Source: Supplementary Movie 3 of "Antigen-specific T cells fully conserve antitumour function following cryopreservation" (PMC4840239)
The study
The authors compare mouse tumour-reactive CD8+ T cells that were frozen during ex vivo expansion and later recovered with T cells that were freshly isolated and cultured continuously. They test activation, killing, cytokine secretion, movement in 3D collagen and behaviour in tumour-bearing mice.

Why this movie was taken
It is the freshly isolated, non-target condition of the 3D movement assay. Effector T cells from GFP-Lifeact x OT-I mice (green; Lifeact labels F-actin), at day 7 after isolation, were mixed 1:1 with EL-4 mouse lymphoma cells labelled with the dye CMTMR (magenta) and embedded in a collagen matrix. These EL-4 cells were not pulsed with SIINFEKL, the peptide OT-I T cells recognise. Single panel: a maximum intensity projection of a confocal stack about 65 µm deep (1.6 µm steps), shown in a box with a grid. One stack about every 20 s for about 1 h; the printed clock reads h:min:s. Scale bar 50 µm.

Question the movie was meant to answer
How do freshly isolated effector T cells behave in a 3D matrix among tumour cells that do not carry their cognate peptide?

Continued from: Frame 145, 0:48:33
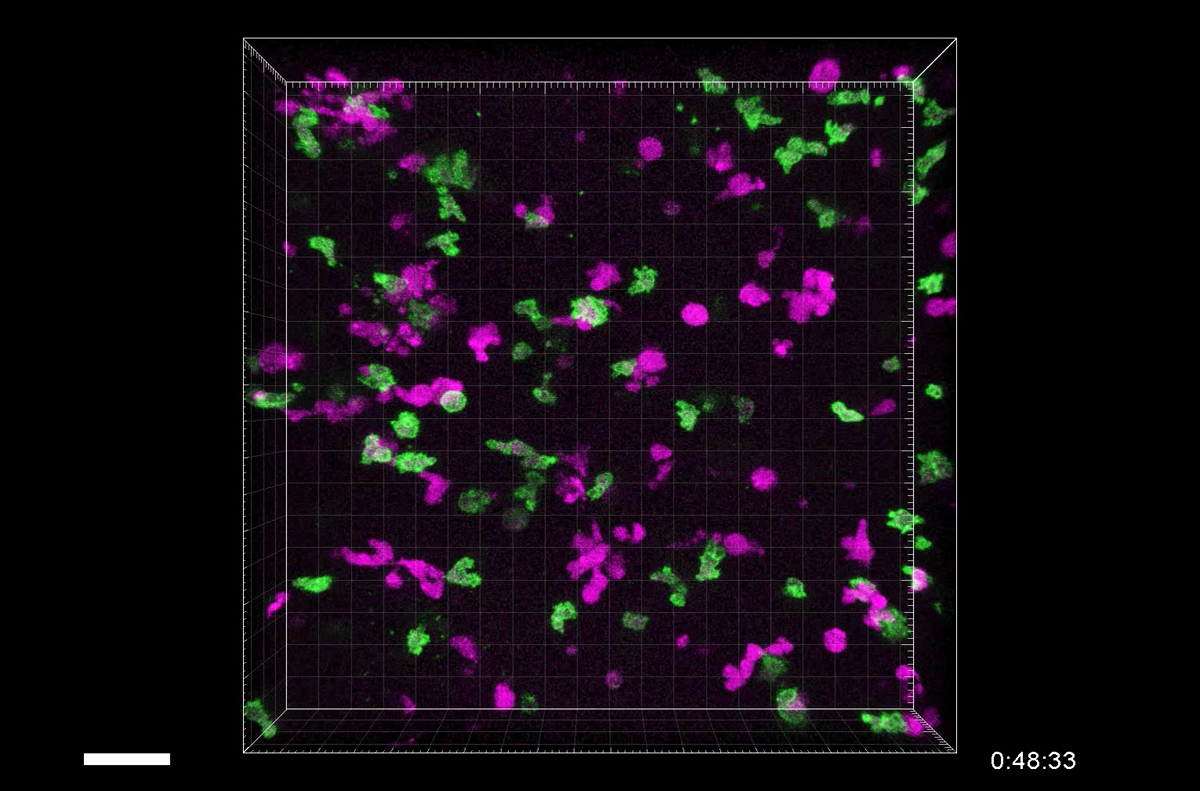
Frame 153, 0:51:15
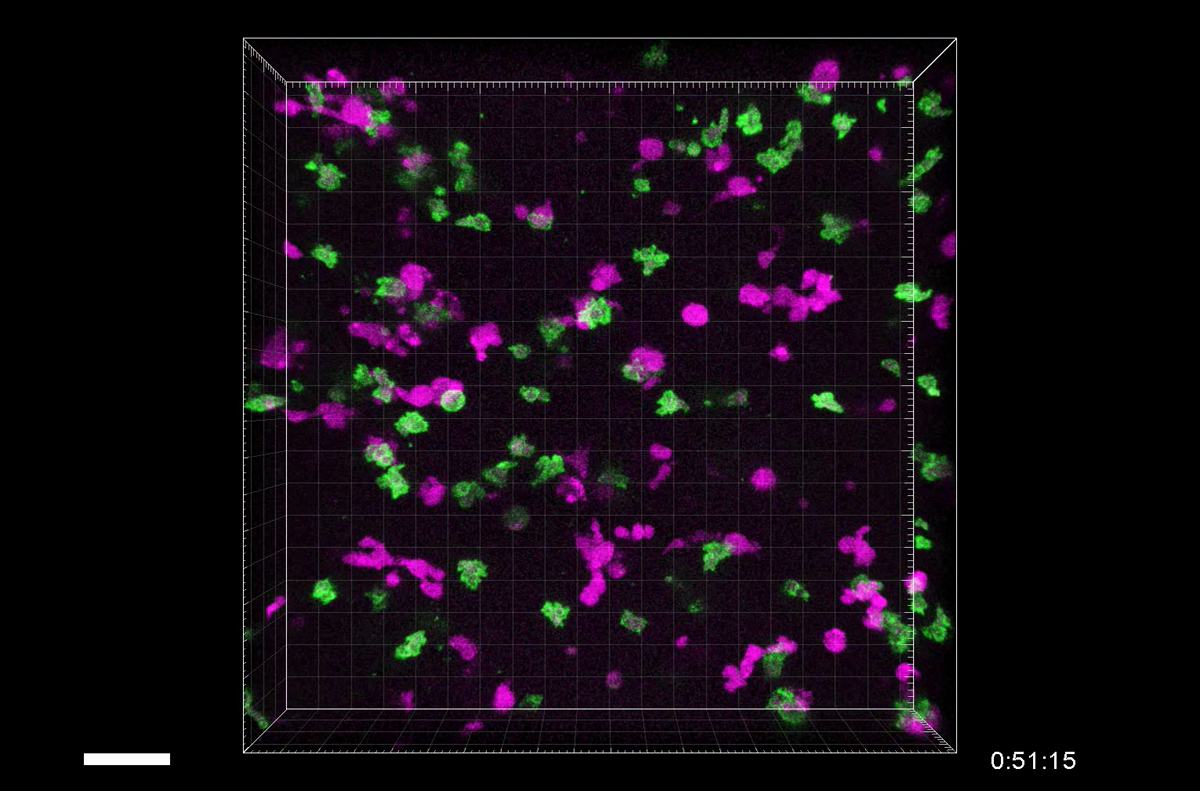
The T cells keep dispersing and searching, and even prolonged contact with unpulsed EL-4 cells can end in release. The T cell that still touched the end of the lower-left clump is now separated by a clear gap. Another leaves the upper-left clump, moving about 24 µm in projection, roughly 9 µm/min; both clumps keep their dye.

T-cell groups break up too. The broad upper-left cluster splits within about a minute, leaving some members over an EL-4 cell, and the chain below centre separates into compact, angular cells, probably as contraction overcomes weak adhesions. Engagement also resumes: near the lower right corner a T cell climbs onto its EL-4 neighbour. The central EL-4 cover shifts to one side, exposing part of the face.

The two-lobed body beside the lobed EL-4 cell gains a third lobe, with no T cell visible on it. The lobes stay joined in a chain, so blebbing or ordinary reshaping of one cell fits better than fragmentation, and this is not evidence of T-cell killing. The rounded T cell to the left stays put.

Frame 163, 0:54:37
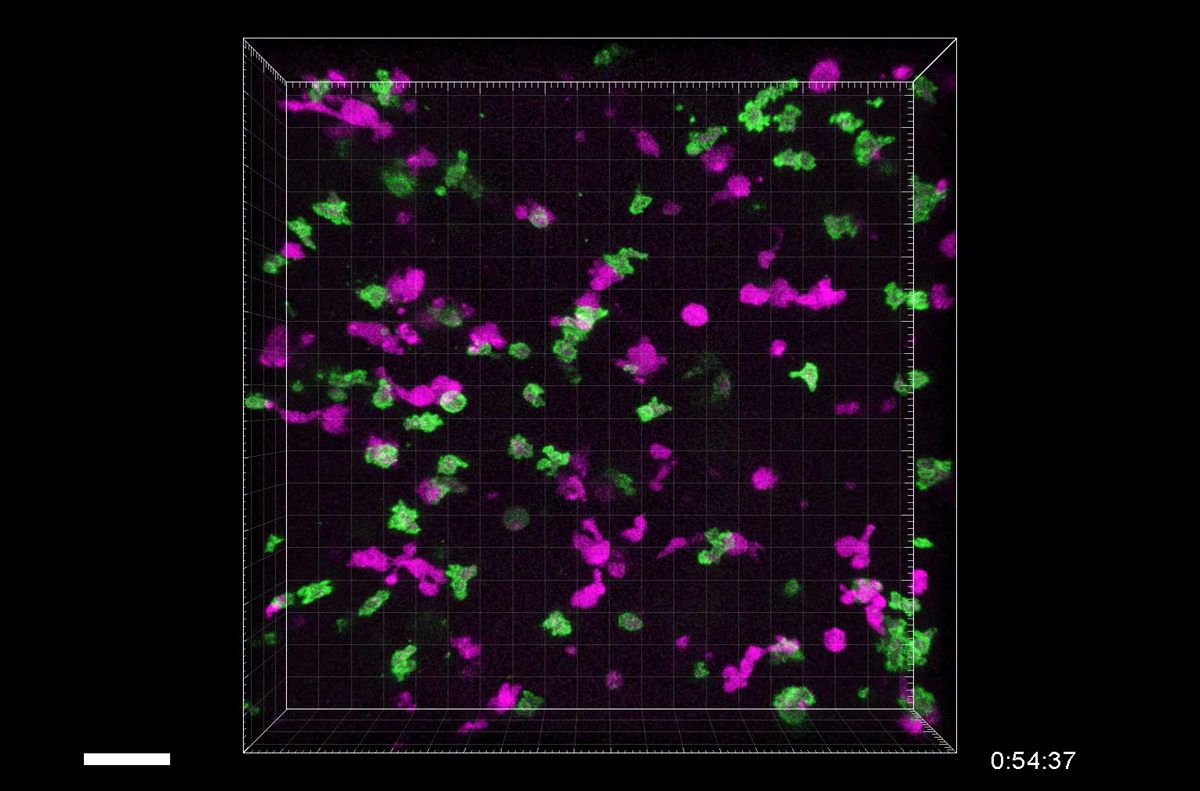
The T cells keep sampling unpulsed EL-4 cells, with new contacts offsetting releases. Near the centre, one T cell crawls about 17 µm in projection and reaches an EL-4 cell by about 53:37. To its left, a compact F-actin-rich body sends a strand toward another EL-4 cell; by the end one T cell touches that cell while another lies behind it, so the body was probably two overlapping cells. Release continues as well: a large EL-4 cell near the centre loses almost all its T-cell cover but keeps its dye, and a T cell leaves a fellow T cell at about 7 µm/min.

At the lower right, T cells gather into a broad cluster. Nearby, a rounded Lifeact shell now masks most of one EL-4 cell's dye; stacking, spreading or dye loss are all possible.

The three lobes beside the lobed EL-4 cell draw together into one mass by about 52:56, which supports reversible reshaping. At about the same time the lobed EL-4 cell's lower part pulls away on a narrow stalk and a gap opens. No T cell lies in that gap, so two neighbouring EL-4 cells parting is the likeliest reading, though pinching of one cell is possible. The rounded T cells stay put.

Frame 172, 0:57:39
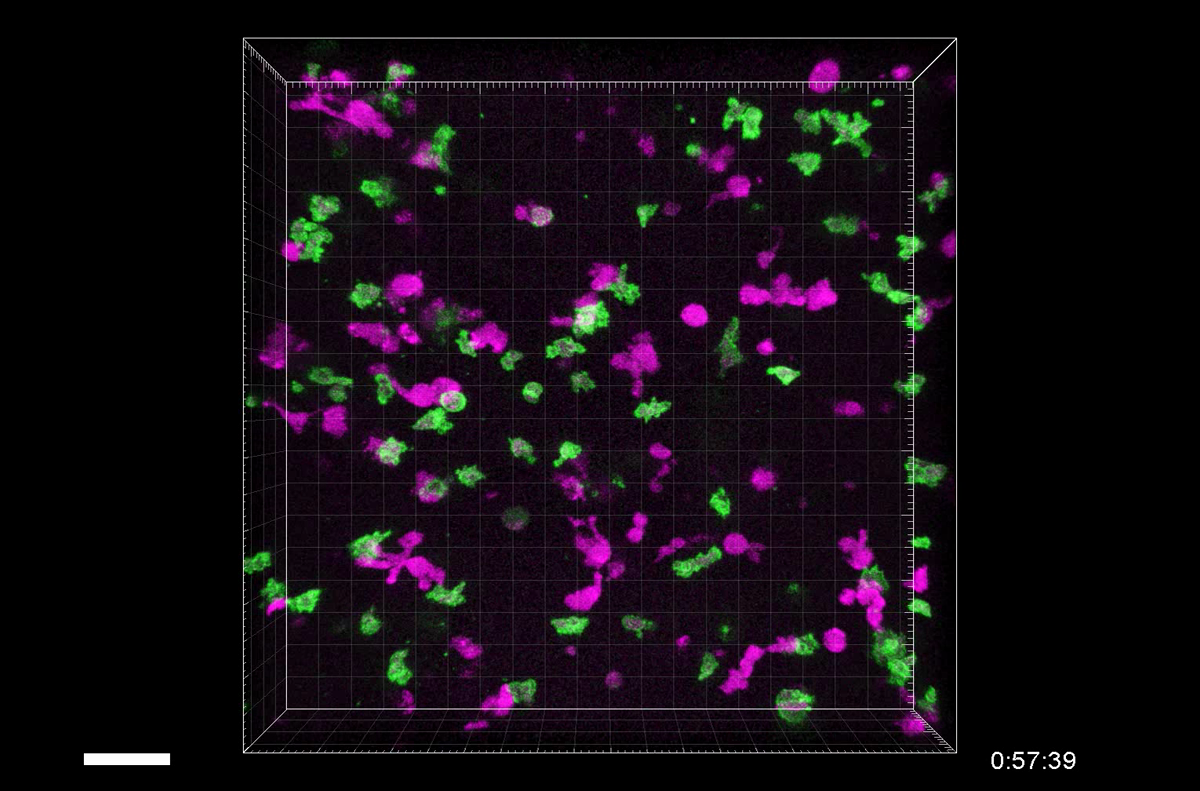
The T cells keep searching to the end of the hour, and unpulsed EL-4 cells still work as temporary stopping places. One T cell crosses open gel to the branched lower-left EL-4 clump and spreads over one arm, moving about 26 µm in projection at roughly 9 µm/min, while another slides along the far margin. Release continues right of this, below centre: T-cell cover shifts off an EL-4 cell and exposes a smooth, dye-bright body. At the upper left, T cells gather beside one EL-4 cell and another lengthens along a second, so contacts are replaced as they are lost.

A blurred T cell right of centre becomes a sharp spindle, probably by crawling into the imaged depth. The Lifeact shell at the lower right now shows more dye inside, which favours a shifting coat or stacking over dye loss.

The rounded T cells stay put and the central EL-4 cell stays covered, so a minority of long contacts persists. No clear killing appears, consistent with absent cognate peptide, though only the pulsed condition can test that.

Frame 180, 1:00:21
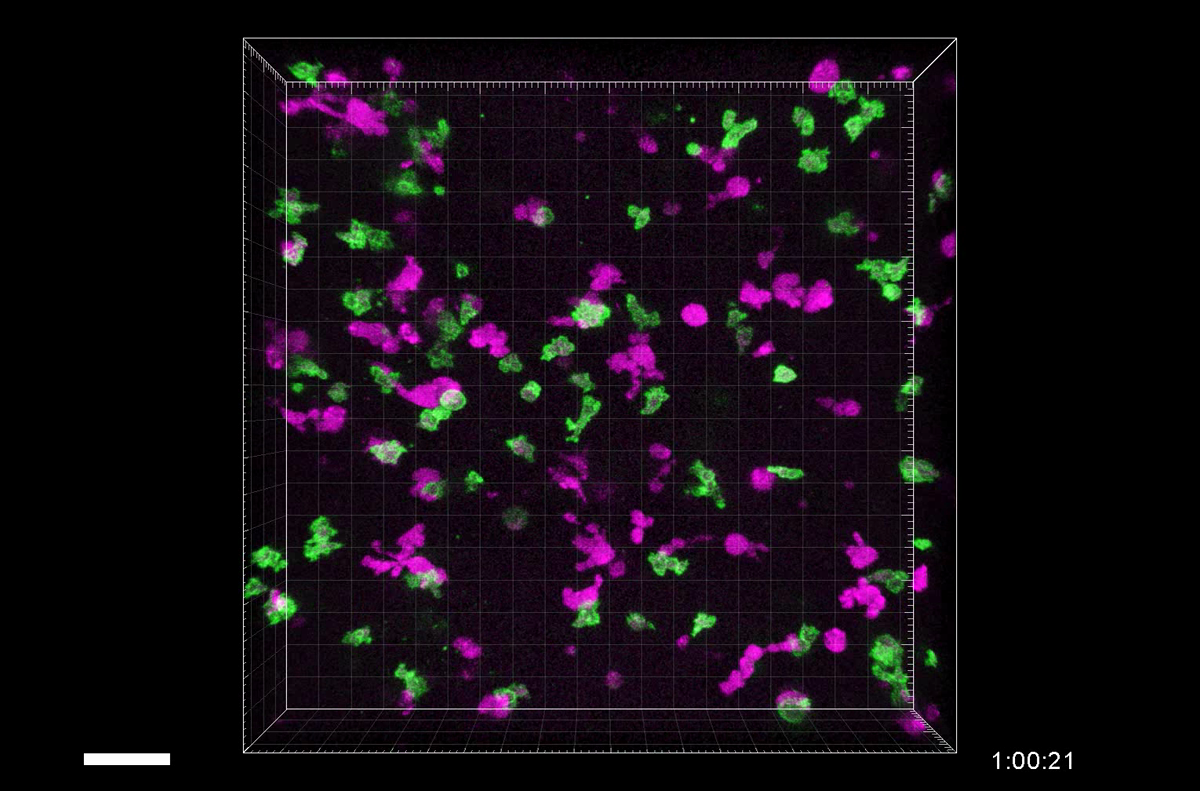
The T cells are still crawling and letting go an hour in, so the search shows no sign of fading. The T cell over an upper arm of the branched lower-left EL-4 clump leaves by about 59:00 and ends roughly 28 µm away in projection, about 10 µm/min; a second T cell moves over another arm. Beside the central EL-4 cell, a T cell peels off the upper neighbour and lengthens in open gel, while the main cover only shifts. Below centre, a T cell leaves a dim EL-4 cell, stretching behind a broad front as its rear lags.

New contacts replace these. One T cell reaches the lower margin of a smooth EL-4 cell, and to the right another lies over a round EL-4 cell by about 59:20, then protrudes as a spindle beyond its far side.

The lower-right Lifeact shell slips to one side, exposing dye-bright cytoplasm, further evidence against dye loss. The rounded T cell on the elongated EL-4 cell left of centre stays put, with no clear killing.

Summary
Effector OT-I T cells crawled through collagen for the whole hour, using unpulsed EL-4 cells as temporary stops. Lifeact showed polarised cells whose fronts advanced before a narrow rear caught up, which fits actin-driven protrusion followed by myosin-driven retraction. The cells I followed moved roughly 5–11 µm/min in projection, but these were the fast ones: across all tracked T cells the median net speed over two minutes was about 2.4 µm/min, and about a fifth moved less than 1 µm/min. Movement in depth is missed.

Release was visible by 0:03:02, and the released cell had a new EL-4 partner by 0:05:24. By 0:08:05 longer contacts were also ending, and departing cells often met another EL-4 cell or a fellow T cell. At about 0:21:14, 0:24:36 and 0:27:39 the rear was the last part to leave. Around 0:38:06 one T cell travelled along a tailed EL-4 cell as fast as others crossed open gel. Clusters formed and split throughout, and the large left cluster of early frames had dispersed by 0:45:31.

Crawling and release continued at 1:00:21. A minority differed: the central EL-4 cell stayed covered by shifting T cells, and some rounded T cells did not move. EL-4 cells reshaped continually, but exposed ones kept their dye and I saw no clear killing. One small, already immobile body carrying both signals lost them abruptly at about 0:36, with no intact T cell touching it.

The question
Among tumour cells lacking cognate peptide, most freshly isolated effector T cells keep moving, touch EL-4 cells and usually let go without evident killing. The movie answers this clearly in kind. Release (0:03:02, 0:34:24), crossing without arrest (0:38:06) and continued search (1:00:21) show it best. T cells overlapping or touching EL-4 cells were nearly as fast as free ones (median about 2.1 against 2.5 µm/min), so contact alone does not arrest them.

It answers only partly in amount. Projection can mimic contact, clusters blur the tracking, and some contacts lasted. Dye retention over one hour is also a weak test of killing. This movie alone cannot show that missing peptide causes the release. Measured the same way, the companion movie of fresh T cells with SIINFEKL-pulsed EL-4 cells gave about 1.2 µm/min, and cryopreserved T cells with unpulsed EL-4 cells gave about 2.2 µm/min. That fits an antigen stop signal and similar searching after freezing, but it is one field per condition.

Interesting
1. Rounded T cells have different fates. Some stay fixed for the hour, including one on an elongated EL-4 cell left of centre. Another, fixed for 31 minutes, polarised at about 0:31:40 and crawled away. A small rounded body to the left lost its signal within 20 s at about 0:36, probably by rupture. Rounding could therefore mean pausing, stable adhesion or dying. A viability dye, calcium imaging and LFA-1 blockade would separate these.

2. EL-4 cells lobe, elongate and retract. Beside the lobed cell below centre, one body drew into a chain of three lobes and gathered up again by about 0:52:56, while a smooth sphere right of centre hardly changed. This could be bleb-based tumour motility, varied cell health or a response to T cells. The reshaping is clear, but overlapping neighbours could contribute. EL-4 cells imaged alone, with a membrane label and myosin inhibition, would test it.

3. T cells repeatedly pair, cluster and part. This could be integrin adhesion, chance meetings in shared gel channels or chemokine attraction, which other work reports when cytotoxic T cells engage cognate targets [PMC7669268]. I am confident of the turnover but not of attraction. Comparing 3D tracks with randomised ones, then blocking LFA-1 or chemokine receptors, would distinguish them.

